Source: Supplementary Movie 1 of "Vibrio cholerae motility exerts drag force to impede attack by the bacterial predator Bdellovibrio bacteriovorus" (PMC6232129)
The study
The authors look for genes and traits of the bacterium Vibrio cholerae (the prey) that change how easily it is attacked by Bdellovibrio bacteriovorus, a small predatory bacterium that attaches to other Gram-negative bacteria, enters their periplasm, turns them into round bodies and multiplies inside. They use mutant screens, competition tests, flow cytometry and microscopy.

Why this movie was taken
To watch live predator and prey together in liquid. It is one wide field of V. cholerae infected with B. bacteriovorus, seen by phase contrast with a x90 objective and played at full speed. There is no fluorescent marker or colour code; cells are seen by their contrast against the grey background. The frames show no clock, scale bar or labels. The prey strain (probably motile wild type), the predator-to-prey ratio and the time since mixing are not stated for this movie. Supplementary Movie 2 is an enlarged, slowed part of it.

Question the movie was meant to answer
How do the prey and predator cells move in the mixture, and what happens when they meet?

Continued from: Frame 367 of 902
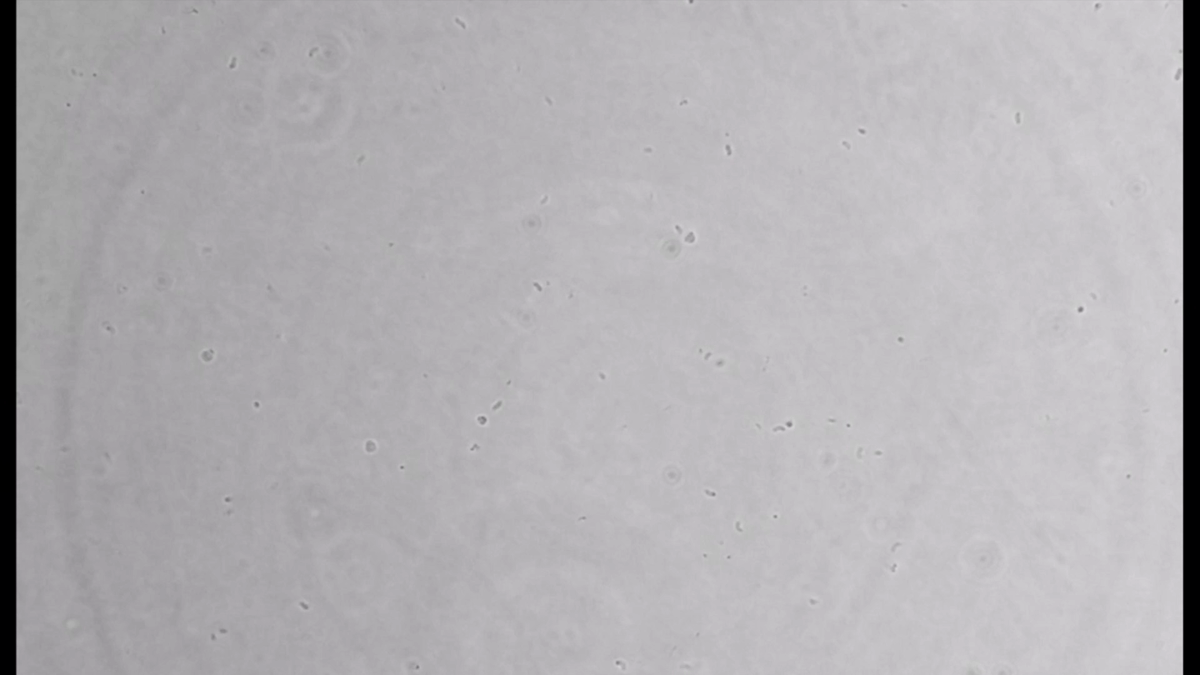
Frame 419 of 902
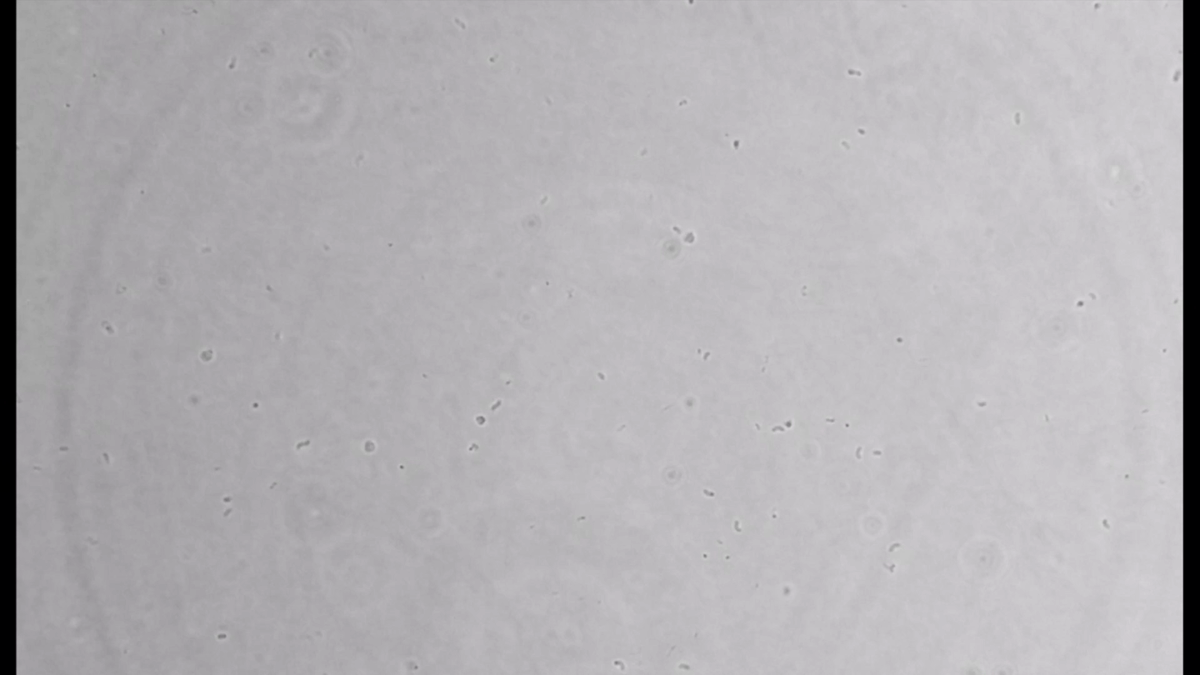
The drifting cell actually reaches the small resting pair below the central rounded body, and even this contact does not hold. Early in the interval its blurred outline overlaps the pair; it then sharpens, moves three or four body lengths away in slow steps and blurs again, while the pair remains unchanged. Its slow exit, like its slow approach, points to a drifting cell, and the overlap may have been partly at a different depth. A predator making only a reversible first contact cannot be excluded, but nothing marks it as one.

The wandering rod has shifted less than a body length and now looks shorter, probably tilted toward end-on, while the speck near it stays put. The cell beside the curved rod right of centre also keeps its place and compact outline.

Midway, a prey-sized cell passes within a few body lengths of the knobbed rounded body at left and soon disappears, and the body does not respond. The two offset parts at lower left now form a single rod, favouring hinged daughters, though replacement by a swimmer is possible. A new long, bent cell left of another rounded body could be a dividing vibrio or two joined cells. No new rounding is visible.

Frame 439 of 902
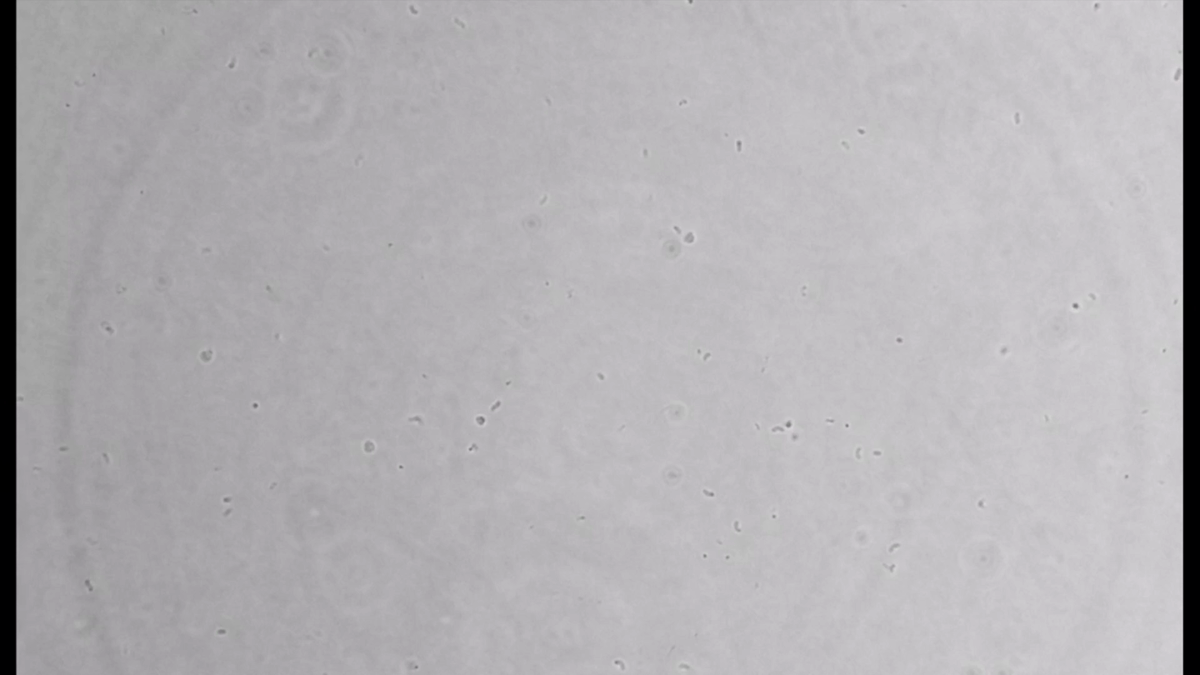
One long, bent *Vibrio* is motile, and it passes a probable bdelloplast without being caught. The cell last seen left of the rounded body in the lower left runs past above it, keeping a gap of about three body lengths, then turns beyond it and swings back down and away to the right, still bent. Travelling as one unit fits a dividing vibrio, or two joined cells, with at least one working flagellum; the turn could be a motor reversal or the curved path of a cell rolling near glass. The rounded body neither moves nor responds.

The wandering rod above the central body looks long and upright again after barely shifting, so its earlier shortening was tilting, not rounding. A compact, slightly blurred cell rises into view and lies close below the curved rod and its compact companion right of centre. A predator making first contact is possible, but so is a vibrio drifting at another depth. Elsewhere, several rods leave or enter the layer. The compact companion itself remains in place, and no new attachment or rounding is visible.

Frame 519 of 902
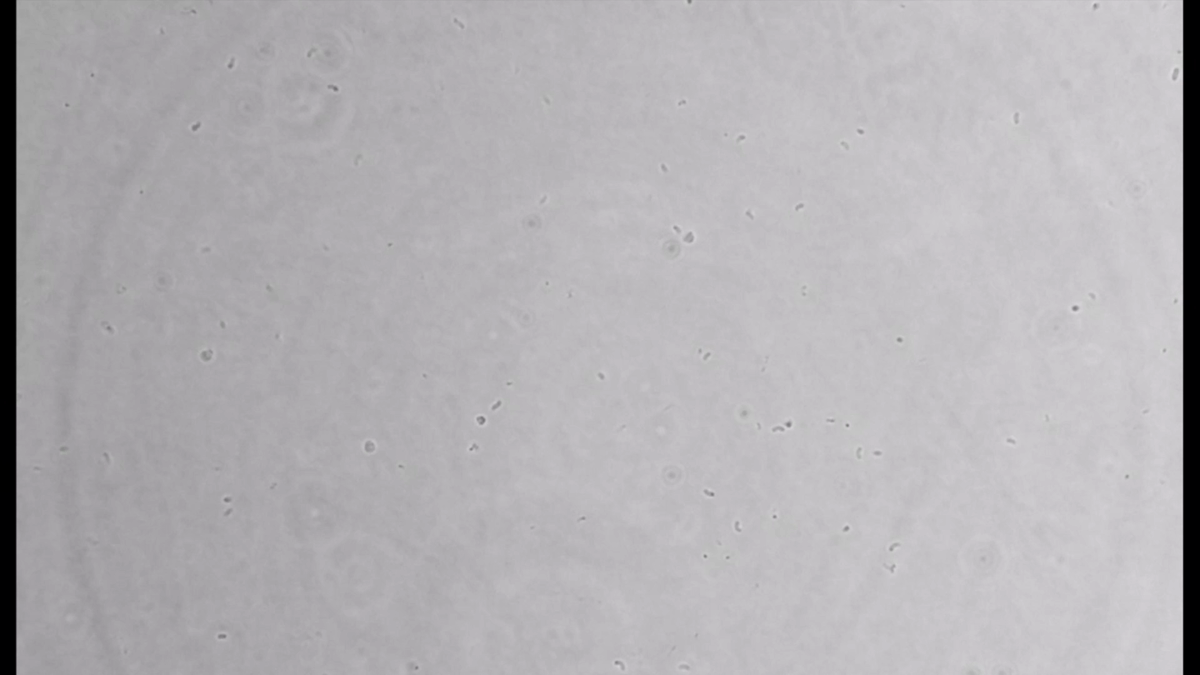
A vibrio breaks loose beside the knobbed rounded body, swims round it within a body length and is not caught. The compact dark cell that had stood still below the body past mid-interval fades as it starts to move, travels left, turns up beneath the body, skirts its right side and then pauses about two body lengths to its upper right before moving on. Its changing outline, from dot to rod, is what a tethered vibrio seen end-on would give once it leaves the glass; a *Bdellovibrio* binding the body would have stayed. The body keeps its shape and place.

The compact cell below the curved rod right of centre also moves on. It crosses over the rod, close enough to touch, then lies beside the neighbouring faint rod and drifts slowly out of focus. So two cells have met the same settled rod with different outcomes: this visitor leaves, while the earlier companion stays attached or stuck. The long, bent cell at lower left has left too.

The wandering rod turns sideways with little travel, favouring slow rotation near the glass. New prey-sized cells at upper left and right of the central body reflect continued swimming through the layer. No new rounding is visible.

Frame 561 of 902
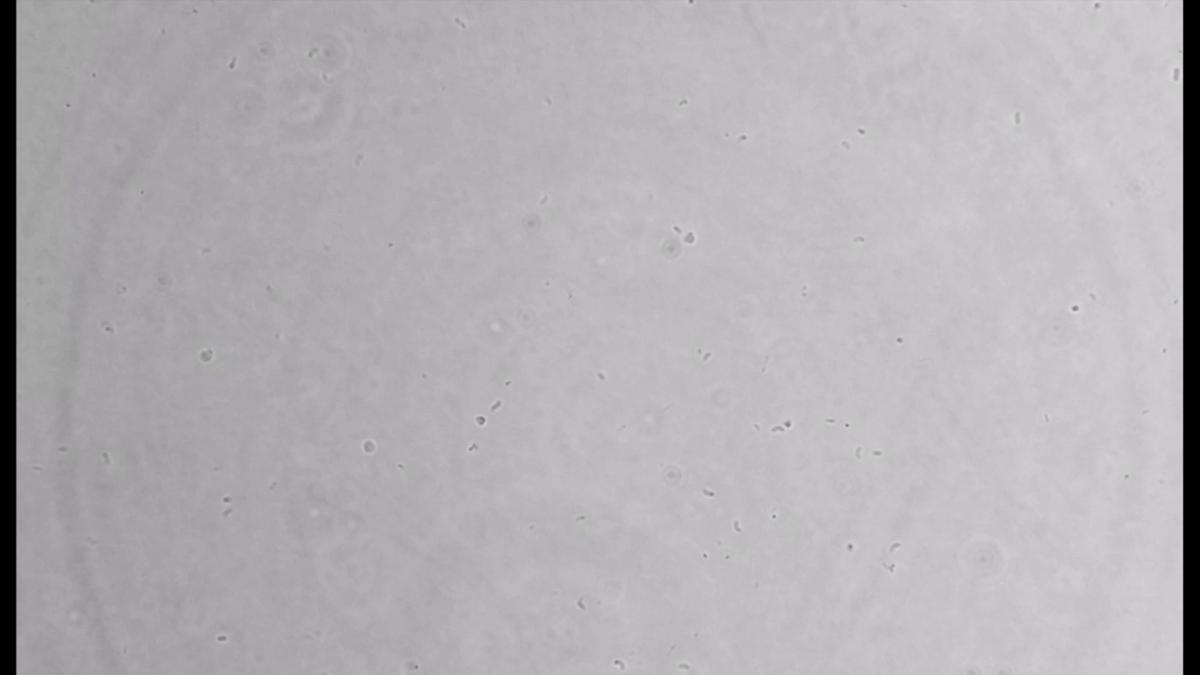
A swimming vibrio visits two probable bdelloplasts in turn and is caught at neither, so passing close by is still not attack. The short rod that skirted the knobbed rounded body at left heads upward, then arcs right and down in successive runs, coming within about three body lengths of the smooth rounded body in the lower left before it is lost. At real-time playback and a 2 µm cell, it covers very roughly 30–60 µm per second, fitting flagellar swimming; neither rounded body responds.

A rod in the upper left swims down and away, whereas one beside the halo edges about one body length and turns, as if loosely stuck. At lower right, a two-part cell shifts slightly and now looks compact: end-on tilting is as likely as rounding. The wandering rod and its speck stay put, and no new lasting attachment is visible.

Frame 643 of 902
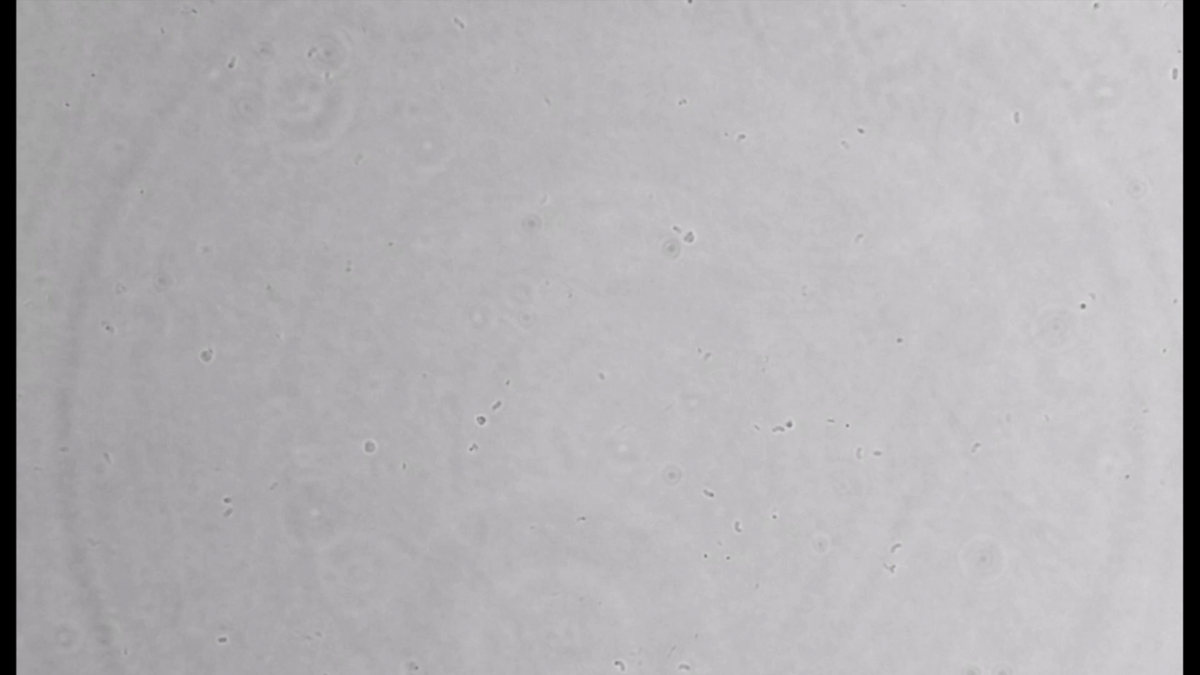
One vibrio is circling clockwise through the upper left, and its loop carries it across the halo and past resting cells without a stop. It enters beside the halo midway, runs down along the halo, turns left near the level of the resting rods, comes back up near the left edge, crosses the halo again and heads down to end as a two-part cell right of the knobbed body's level. The appearances of a dot, a compact cell and a curved rod along this path are one cell tilting as it swims. Its waist could mark a dividing vibrio or prey with an attached predator.

A second prey-sized swimmer, right of the settled couple at centre right, makes about one and a half clockwise turns of its own. Two independent cells turning the same way point to drag near the glass rather than to a response to neighbours.

At lower right, the compact cell I thought might be rounding leaves its place late, and a blurred ring lies about two body lengths away. Release and movement out of focus fits better than early bdelloplast formation. Toward the right edge, a small dark cell creeps about half a body length toward a faint rod; Brownian drift could cause this, and a gap remains. No new attachment or rounding is visible.

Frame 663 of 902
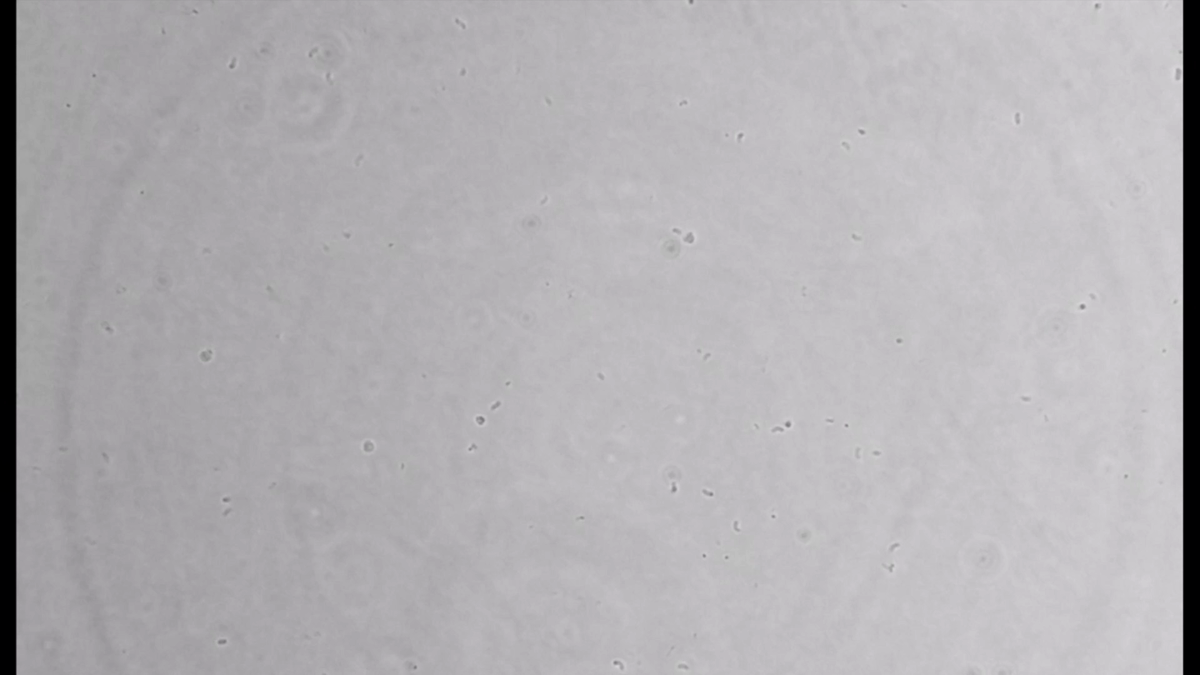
A vibrio is orbiting near the glass rather than running straight, which explains how a swimmer can search one patch repeatedly. The two-part cell I noted last time to the right of the knobbed body's level travels sideways, then up, across and down, almost closing a clockwise loop roughly eight body lengths wide and ending two or three lengths from its start. With the earlier assumptions, it averages very roughly 60–70 µm per second. Such curved paths are expected when a rotating polar flagellum and counter-rotating body drag against a nearby surface; in other work, pili binding the glass tighten vibrio orbits. That makes a dividing vibrio or one curved rod more likely than captured prey, although an attached predator need not stop the motor at once.

Another prey-sized cell appears to run downward through the centre and slow beside a blurred ring, but their different focus makes contact doubtful. The probable bdelloplasts remain unchanged, and the small dark cell toward the right edge makes no clear further approach. No attachment or new rounding is visible.

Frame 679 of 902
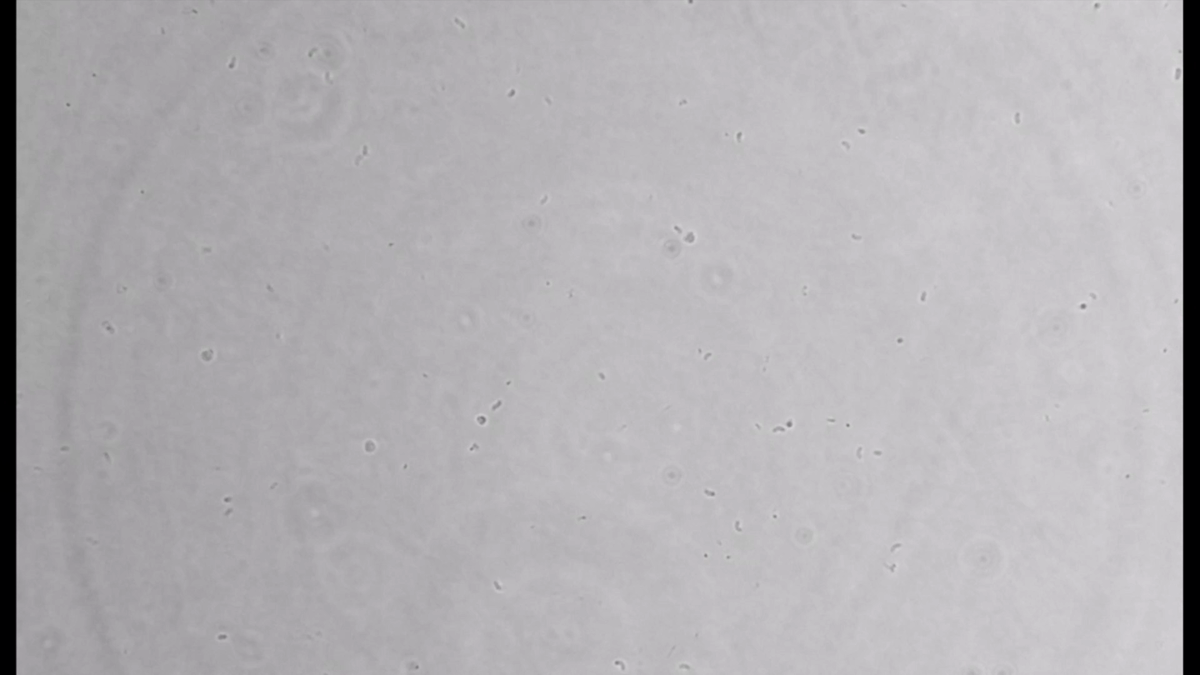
The orbiting vibrio keeps circling and now runs into a neighbour, so surface-guided swimming can itself produce encounters. From its last position, this two-part cell probably went up and left. It can then be followed upward, over to the right and back down, roughly another clockwise turn. It ends touching or nearly touching the resting rod below the halo, which shows no clear response. Its size and shape still favour *V. cholerae*, so this looks like prey meeting prey. A predator riding on it cannot be excluded, and contact only at the last moment cannot show adhesion.

The swimmer that slowed beside the blurred ring below centre has left while the ring stays, supporting a pass at a different depth. Other prey-sized arrivals, including one apparently running upward right of centre, fit continued flagellar swimming. A new blurred ring near the central rounded body is probably another defocused cell. The probable bdelloplasts remain unchanged, with no new rounding.

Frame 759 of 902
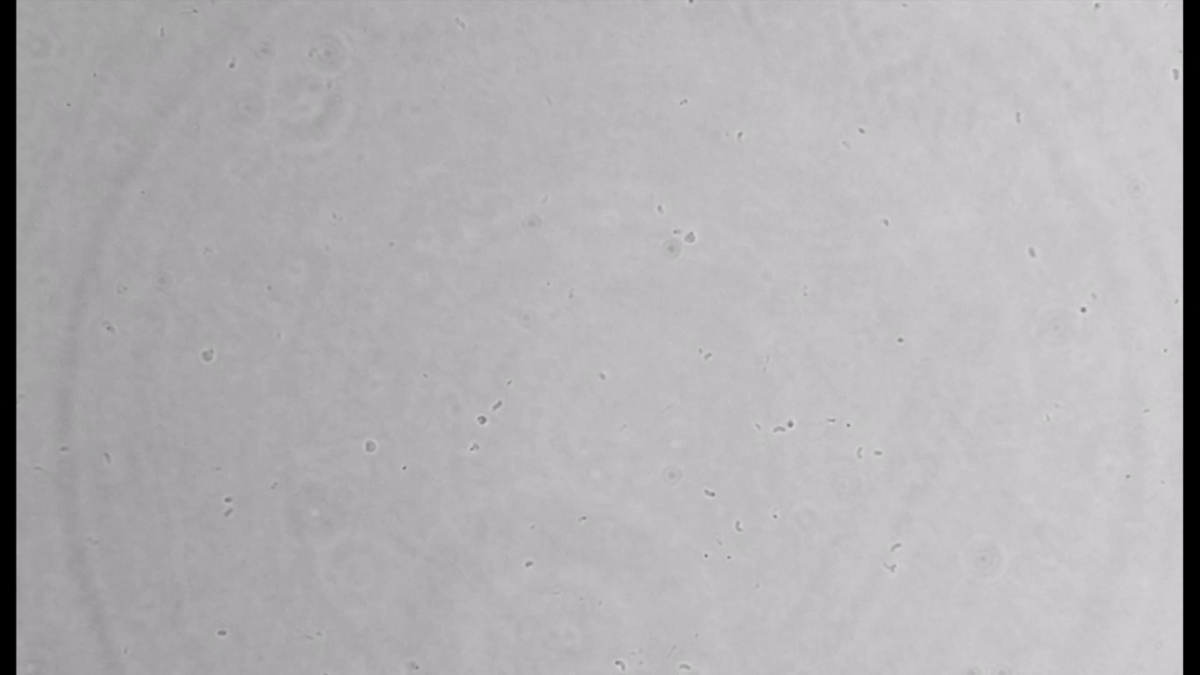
The contact I could not interpret last time was only a touch, which weakens the idea of capture and favours prey meeting prey. Within a few frames the two-part vibrio has left the resting rod below the halo, and the rod stays put. Late in the interval two vibrio-sized swimmers share the liquid below it, at times a few body lengths apart. One of them can be followed down past a resting rod, left, up and back to the right in another clockwise loop, and it is still in this patch at the end. Either could be the earlier orbiter. The repeated direction fits flagellar drag near glass.

The blurred ring near the central rounded body has also gone, supporting a defocused swimmer. At the end a prey-sized cell is running down toward that body and is a few body lengths away. Toward the right edge, the small dark cell has not closed on its faint neighbour, so Brownian drift explains its earlier creep better than predatory approach. The compact cell beside the curved rod right of centre is unchanged. The probable bdelloplasts remain fixed, with no new rounding or new lasting attachment.

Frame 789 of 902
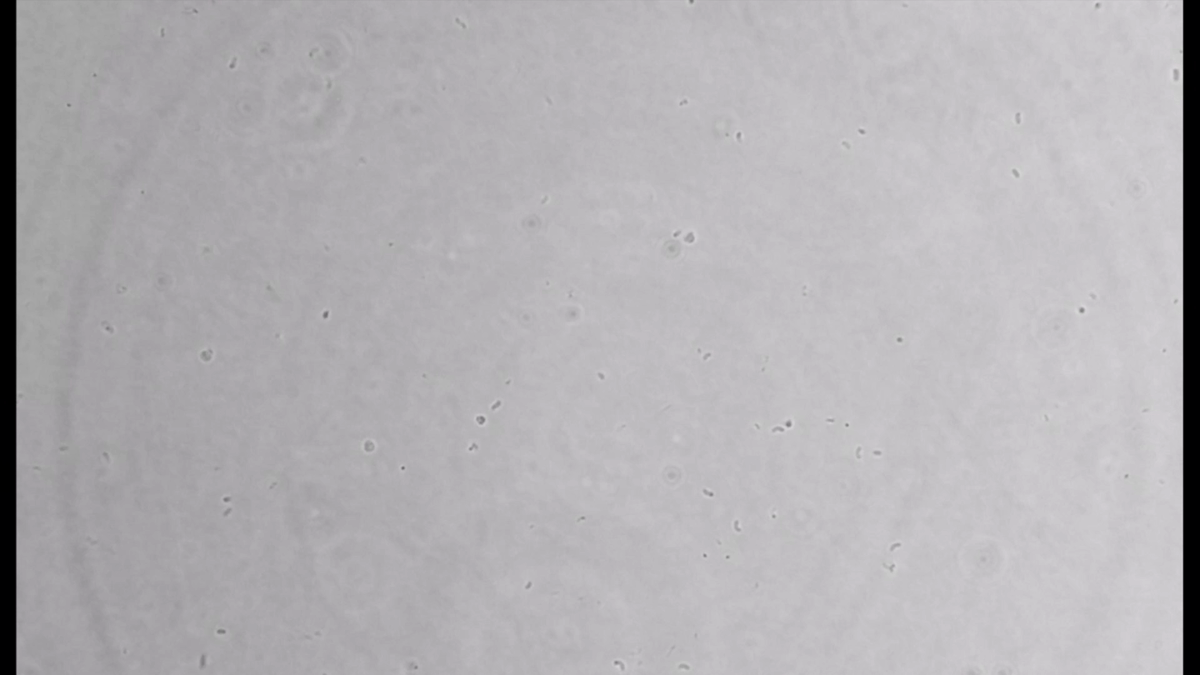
Surface-guided circling continues in the same patch below the halo and returns this vibrio to liquid it has already searched, again without capture. A prey-sized swimmer there can be followed down, left, up, across and down again in a clockwise loop about eight body lengths wide, slowing at the end as it turns back left. With the earlier assumptions it averages at least 50–60 µm per second. Matching direction, size and speed make it probably the earlier orbiter or a similar vibrio, and support flagellar drag near glass over chance turns. The late slowing could be a motor pause or reversal. It ends darker and compact, but tilting is likelier than rounding so soon.

Two probing passes happen early. The swimmer approaching the central rounded body comes within about a body length of that body's small neighbour, then veers off and is gone. Another crosses the upper right in a long, gently curved run, among the fastest here, and passes about a body length from the small dark cell near the right edge. In neither case does the visitor stop or the visited cell respond.

A blurred ring below the central body appears and shifts, fitting a defocused swimmer. The probable bdelloplasts remain fixed, with no new rounding, and no free *Bdellovibrio* can be identified with confidence.

